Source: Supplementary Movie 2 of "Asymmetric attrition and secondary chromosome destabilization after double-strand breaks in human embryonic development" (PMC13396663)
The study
The authors inject Cas9 protein with guide RNA into donated, thawed human zygotes with two pronuclei (day 1), cut a chosen chromosome site, and combine live imaging with karyotyping of the collected cells to study what happens to the cut chromosome.

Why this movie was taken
It follows chromosomes in one injected embryo over the period of the first mitosis. The guide most likely targets the short arm of chromosome X; another guide used in the imaging set targets 16q23.1, and the movie's caption does not say which. Blue is a live DNA dye (SPY650-DNA; the methods also list SPY555-DNA). Single panel; light-sheet maximum projections of z-stacks (2 µm steps, 200 µm total), deconvolved. Cumulus cells around the embryo are also stained and overly bright; some were subtracted from the images. Printed clock 0.5 to 46.8 h, about 15 min per frame; what time zero marks is not stated. No scale bar is visible in the frames seen.

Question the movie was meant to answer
How do the chromosomes and nuclei behave before, during and after the first mitosis in a Cas9-injected embryo, and when?

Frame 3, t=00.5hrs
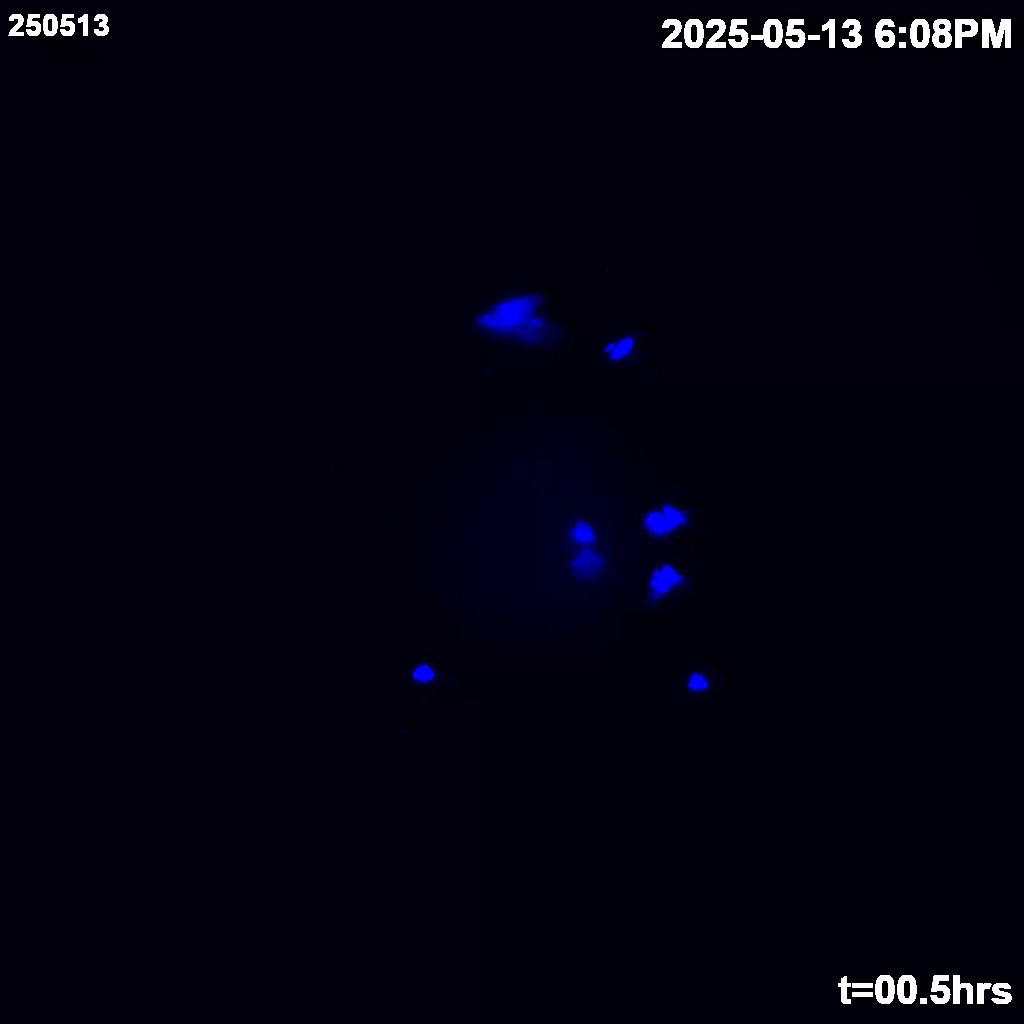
The system is a one-cell human embryo, thawed with two pronuclei that still hold the maternal and paternal genomes apart. Normally each pronucleus replicates its DNA, chromatin clusters where the two meet, both envelopes break down, and a spindle sends one copy of every chromosome to each daughter cell. Here Cas9 has been injected to cut one chromosome site, most likely on Xp. If a break is still unrepaired at mitosis, the arm beyond it loses its link to the centromere, and such an acentric piece can lag, missegregate or end up in a micronucleus. The DNA dye can reveal such errors if the fragment is large enough, but cannot identify the chromosome.

The zygote appears undivided and probably in interphase: its cytoplasm forms one faint disc, with no metaphase plate or separating chromosome sets in view. Two neighbouring DNA bodies lie over it off-centre, one compact and brighter, the other broader and dimmer. They could be the apposed pronuclei, but polar bodies projected over the cytoplasm are also possible; their behaviour at mitosis should decide. The intensely stained nuclei outside the disc are probably cumulus cells, though a polar body among them cannot be excluded.

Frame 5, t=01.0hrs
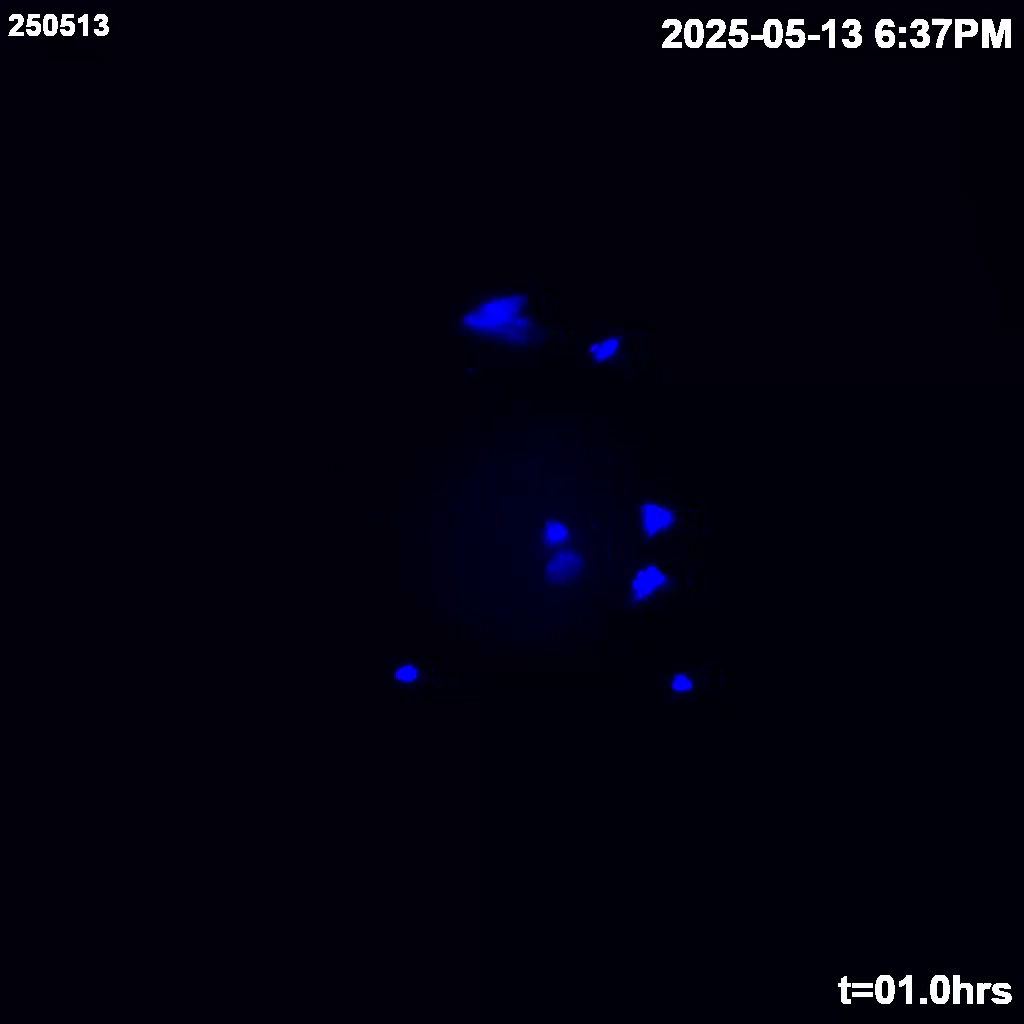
The zygote remains undivided and shows no sign of entering mitosis: over this half hour the two DNA bodies stay separate and do not condense into a plate. One is still compact and bright, the other broader and dimmer.

The pair has moved together toward the middle of the cytoplasm, slightly farther than most of the surrounding cumulus nuclei, which drift the same way with the whole sample. The extra displacement is small but has the same direction in both 15-minute steps. In other human zygote studies, microtubules and dynein bring pronuclei together and help centre them, so this could be late pronuclear positioning before envelope breakdown. A slow roll of the embryo would also carry the bodies across the projection, including polar bodies lying over the cytoplasm, so their identity is still open. Cas9 cutting or repair could be under way in intact nuclei, but the DNA dye would not reveal either.

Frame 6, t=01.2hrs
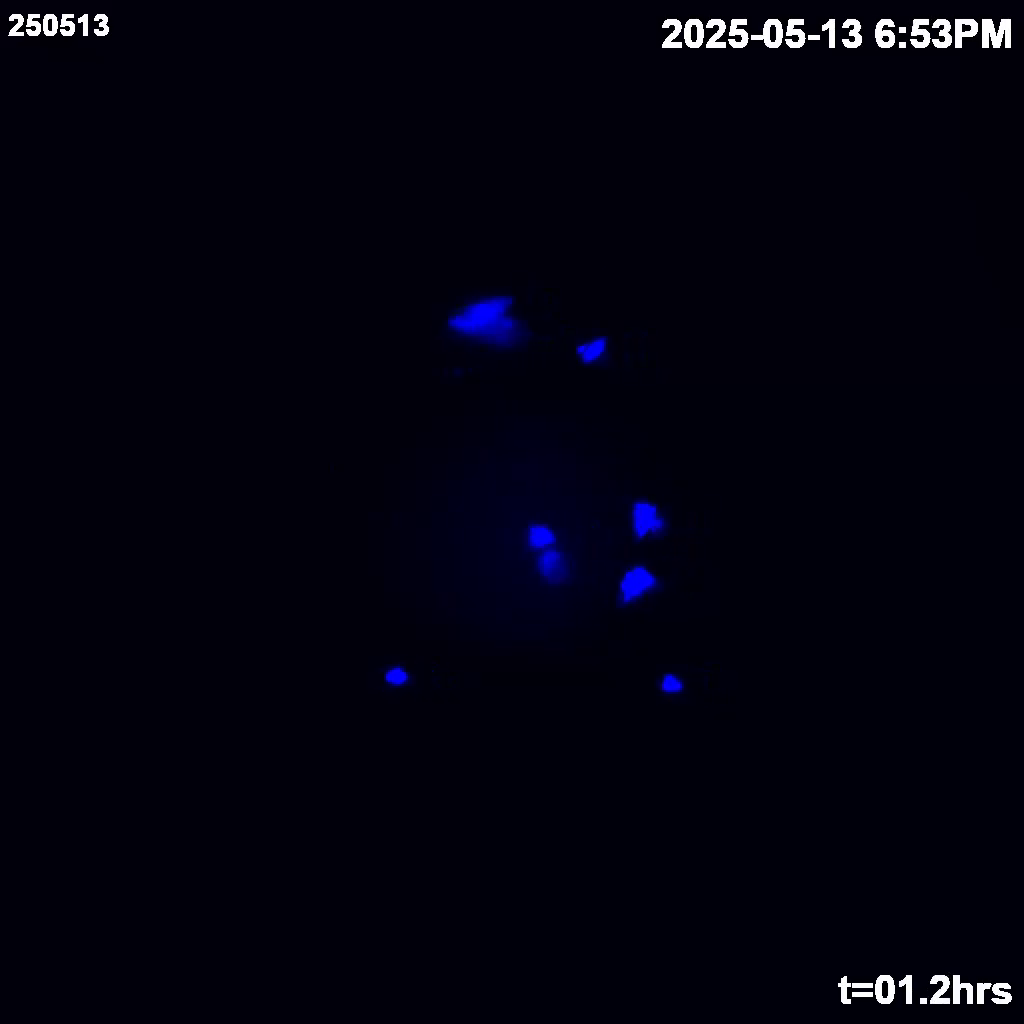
The zygote is still undivided, with no metaphase plate, but the two DNA bodies now lie slightly closer together and the dimmer one has changed. It was broad and diffuse; it is now narrower, with more of its signal concentrated on the side facing its brighter partner, which looks slightly larger. If these are pronuclei, this could be chromatin gathering toward their interface, as other human zygote studies describe before envelope breakdown, or the start of condensation. One 15-minute step cannot separate that from a body turning or shifting in depth within the projection.

The pair's sideways movement now roughly matches that of the surrounding cumulus nuclei, and the nuclei on one side of the embryo shift a little more than those opposite. That fits drift and a slight roll of the whole sample, so the earlier hint of active pronuclear centring is weakened. The bodies' identity remains unsettled, and no separate DNA fragment is visible beside them.

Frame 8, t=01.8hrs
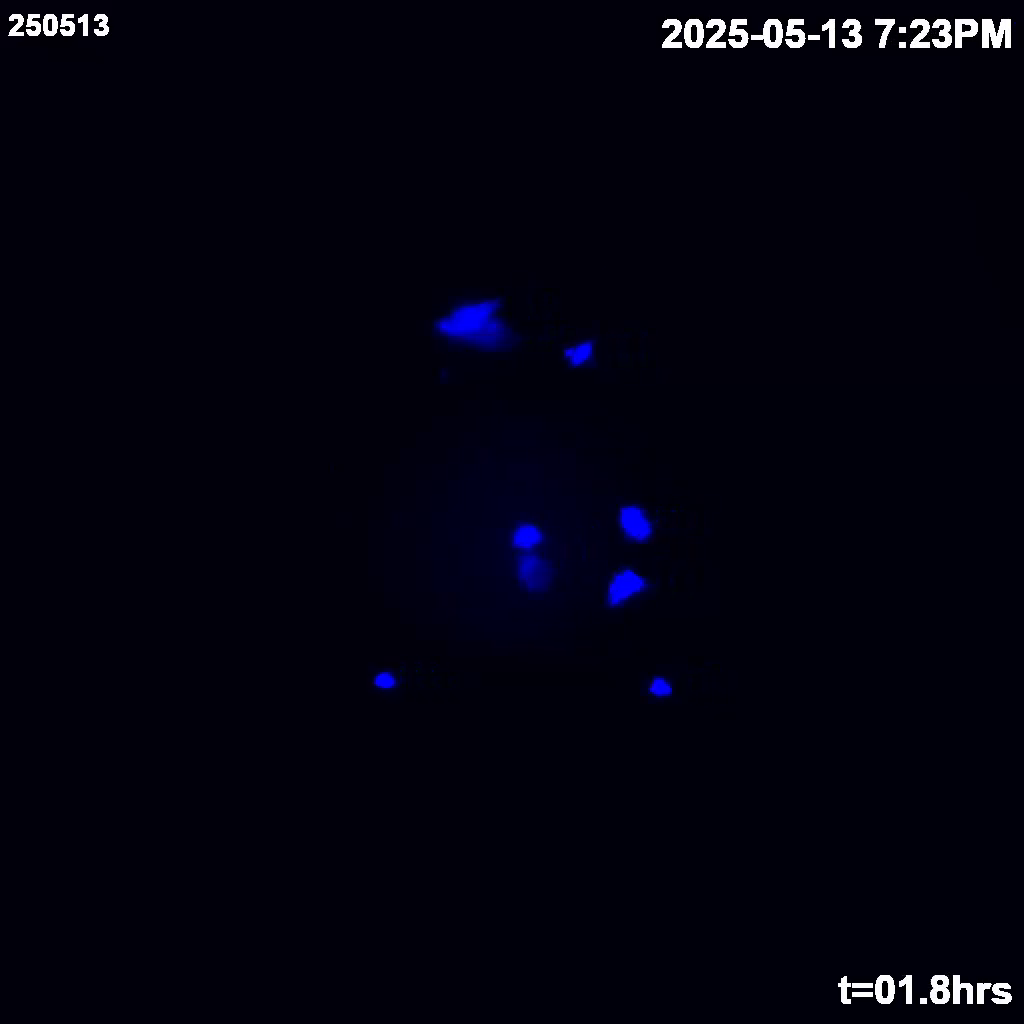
The zygote is still undivided, and nothing indicates that it has entered mitosis. The dimmer DNA body, which had narrowed with its signal concentrated toward its partner, has spread out again into a broad, faint shape, and the gap between the two has widened slightly. My earlier suggestion of chromatin gathering at a pronuclear interface, or of early condensation, is therefore weakened: both should progress toward envelope breakdown rather than reverse within half an hour. A body tilting or shifting in depth fits better, while the brighter one stays compact.

The pair again moves somewhat farther than the surrounding cumulus nuclei, mostly in the first 15 minutes, and its axis turns slightly. Cumulus cells adhere outside the zona, so the zygote may be rotating inside it, or the whole sample rolling; active pronuclear movement remains possible. Whether these bodies are pronuclei or polar bodies is unresolved, and no separate DNA fragment is visible beside them.

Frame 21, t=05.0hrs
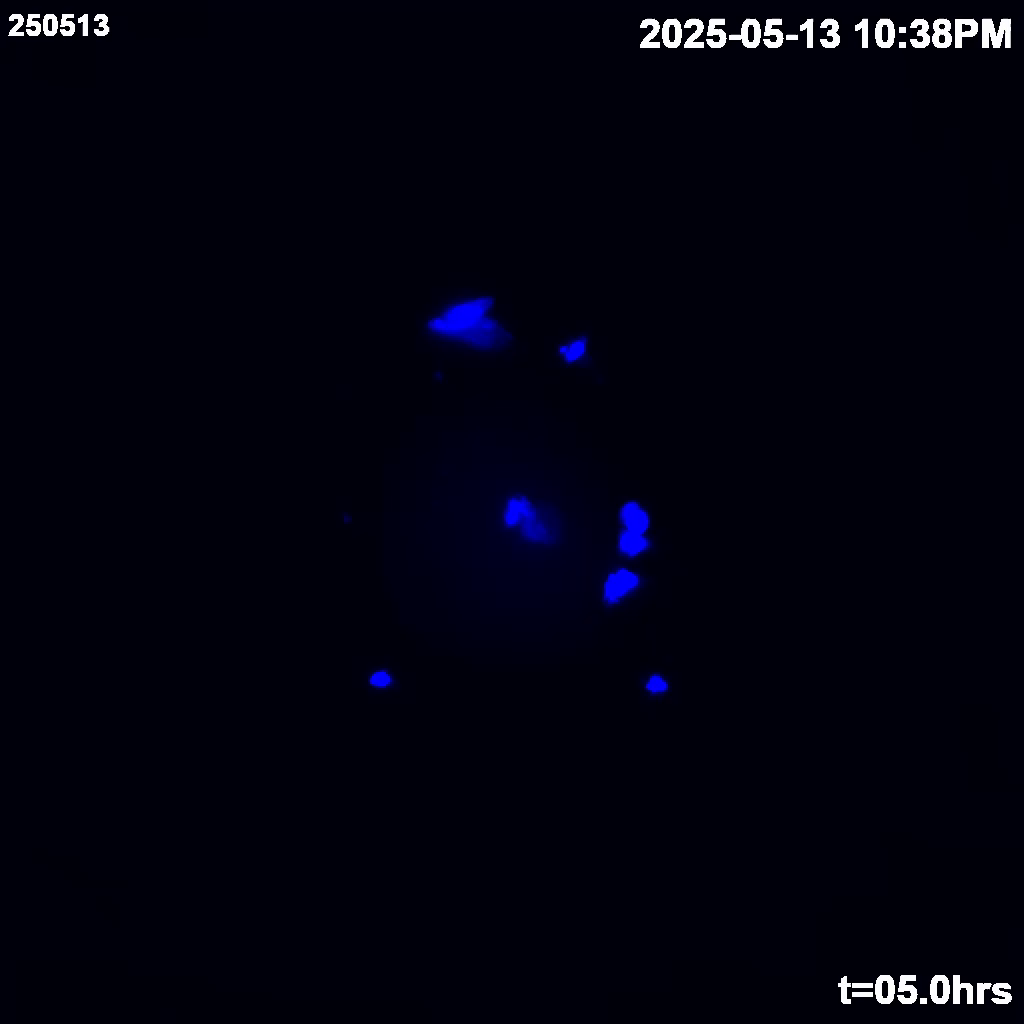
The zygote stays undivided, but its two DNA bodies have come together. They meet or overlap by about t=2.2 and remain joined in projection for almost three hours, while their shared axis keeps turning. The surrounding cumulus nuclei barely shift, so whole-sample drift cannot explain this. Sustained contact close to the middle of the cytoplasm favours pronuclear apposition more than earlier frames did, though rotation of the zygote inside its zona could line up two polar bodies the same way.

By t=5.0 the brighter body has lost its round outline and become bent and lobed. This may be chromatin reorganising or starting to condense before envelope breakdown, but nothing resembles a metaphase plate, and its partner is still diffuse. No fragment has clearly separated.

Beside the embryo, one cumulus nucleus has become two touching lobes. It already looked notched at t=2.2, so these are probably two overlapping nuclei moving apart; division or fragmentation is possible, but this is not the zygote's mitosis.

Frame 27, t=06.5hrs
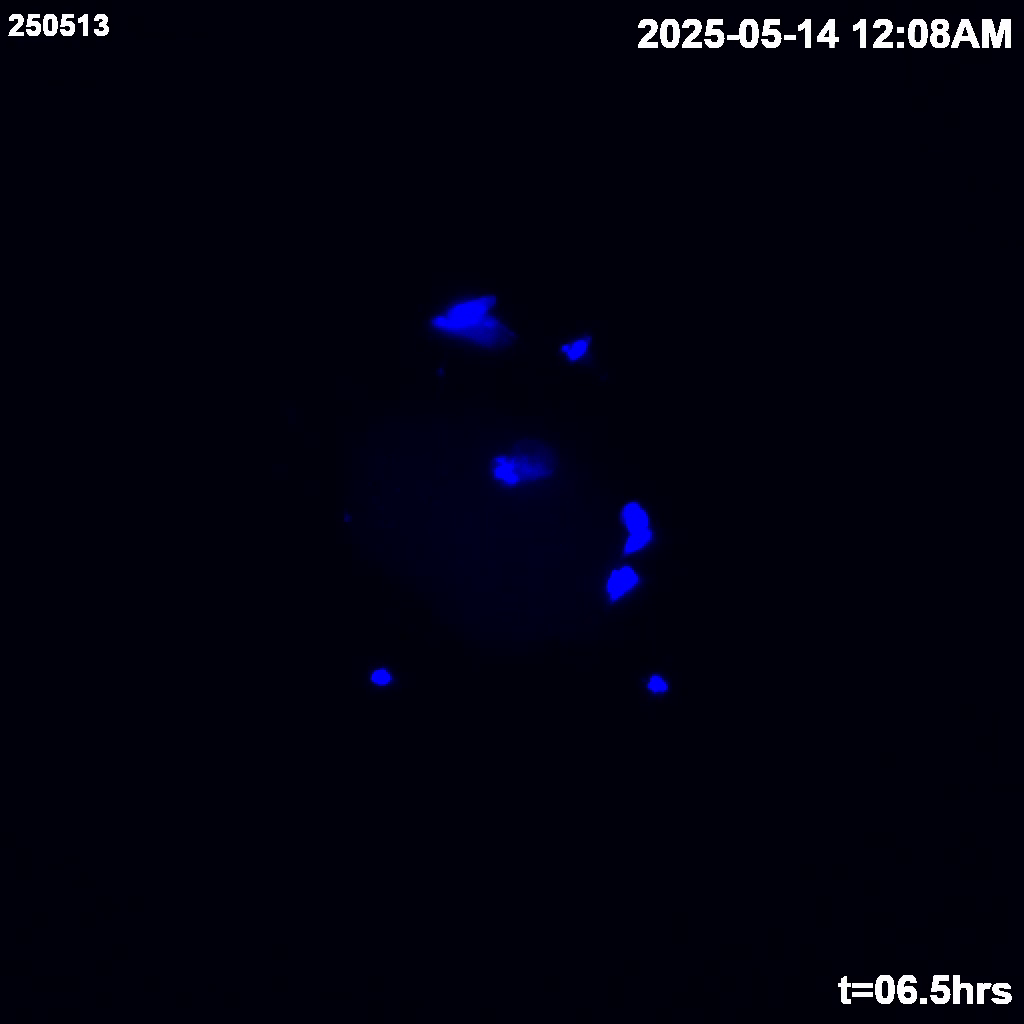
The zygote changes shape as a whole without separating any chromosomes. Its cytoplasm, nearly round through t=5.0, starts to lengthen near t=5.5 to 5.8 and is clearly oval by t=6.5, its length-to-width ratio rising from about 1.2 to 1.5, while the cumulus nuclei outside hardly move. Anaphase should drive two chromosome sets apart along the long axis. Instead the two DNA bodies stay together, form no plate, and shift to the middle of one long side. Contraction of the cell cortex, the start of cytoplasmic fragmentation, or tilt of a deformed cell therefore fits better than cytokinesis.

The pair are probably the two pronuclei, because no other DNA is visible in the cytoplasm and the zygote was chosen for having two. A deforming cell would carry its pronuclei off-centre. Polar bodies lying over the cytoplasm remain possible. The dye does not show whether the chromosome has been cut, and no fragment has clearly left either body.

The two-lobed cumulus nucleus merges and lengthens again, which favours overlapping nuclei over division.

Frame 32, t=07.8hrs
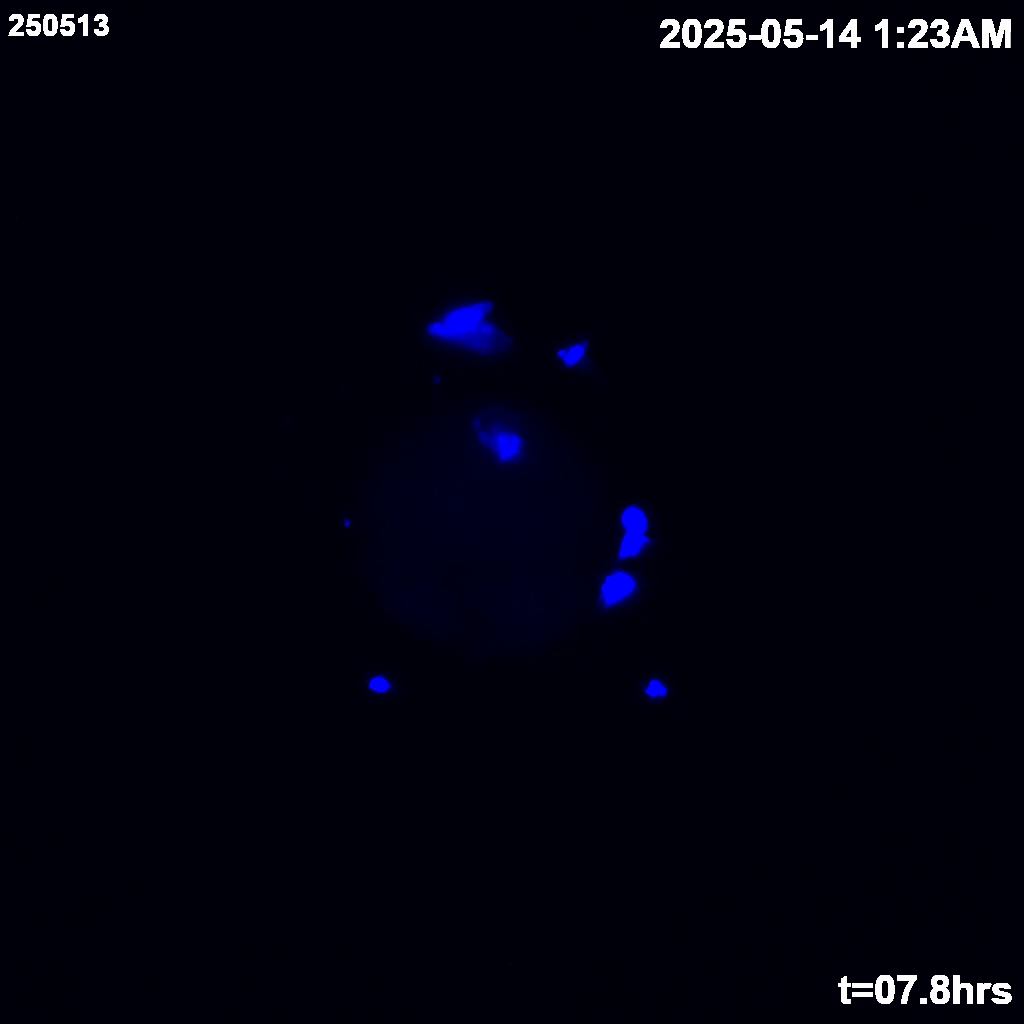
The zygote keeps deforming, and no nuclear division goes with it. Its cytoplasm stays oval until about t=7.0, when the long side opposite the DNA bodies is indented as a furrow would be. By t=7.8 the outline is rounder again, while the half away from the DNA breaks up into two brighter patches with a dimmer gap between them at t=7.2 to 7.8. Because no chromosomes condense or separate, this looks more like cortical contraction or early fragmentation than cleavage. In other human embryos, time-lapse imaging shows fragments forming from the pronuclear stage on, and some are later taken back (PMC11092204). An abandoned furrow is also possible.

The two DNA bodies swing around each other, overlap near t=7.2, and move closer to the cytoplasm's edge while the cumulus nuclei barely shift. They never part toward opposite ends, so they behave as one apposed pair, probably pronuclei carried along as the cytoplasm rearranges. Nothing has segregated yet, so neither normal inheritance nor loss of a cut arm can be judged.

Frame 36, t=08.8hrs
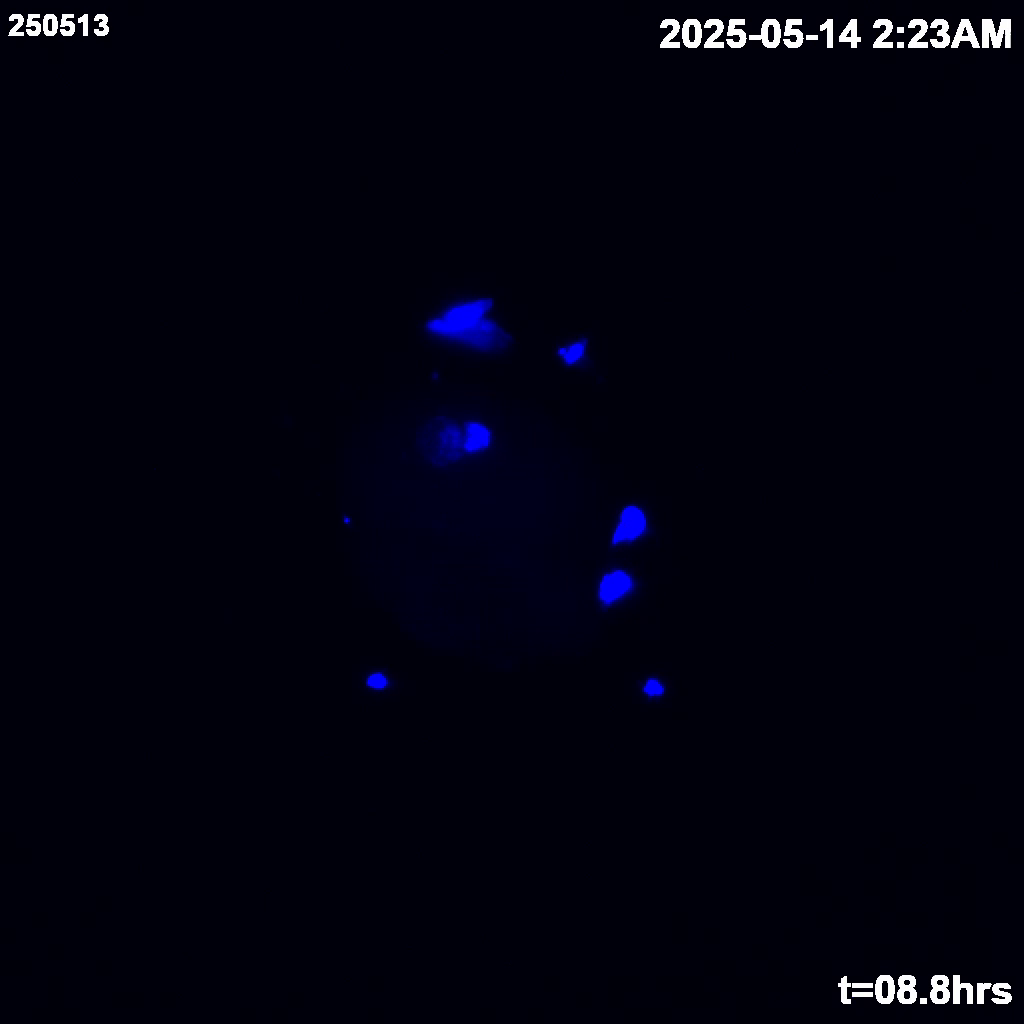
The zygote shows no division this hour: no condensed chromosomes, daughter nuclei or boundary can be made out. Its outline is again slightly drawn out along a slant by t=8.8, which fits a deformed, still uncleaved cell turning or contracting.

The two DNA bodies stay in contact while their axis swings and they travel along the margin, with the cumulus nuclei almost still. Either the zygote rotates inside its zona, or its cytoplasm flows and carries them. The dimmer body now resolves as a rounded compartment with denser chromatin on the side facing its compact partner. It is about a fifth as wide as the original zygote. That size, the round outline and the chromatin gathered at the contact are what other work describes for a human pronucleus, so it is probably one. The compact partner is harder to place: it could be a pronucleus whose chromatin never fully decondensed or has condensed early, or a polar body lying against the other. No separate fragment appears beside them.

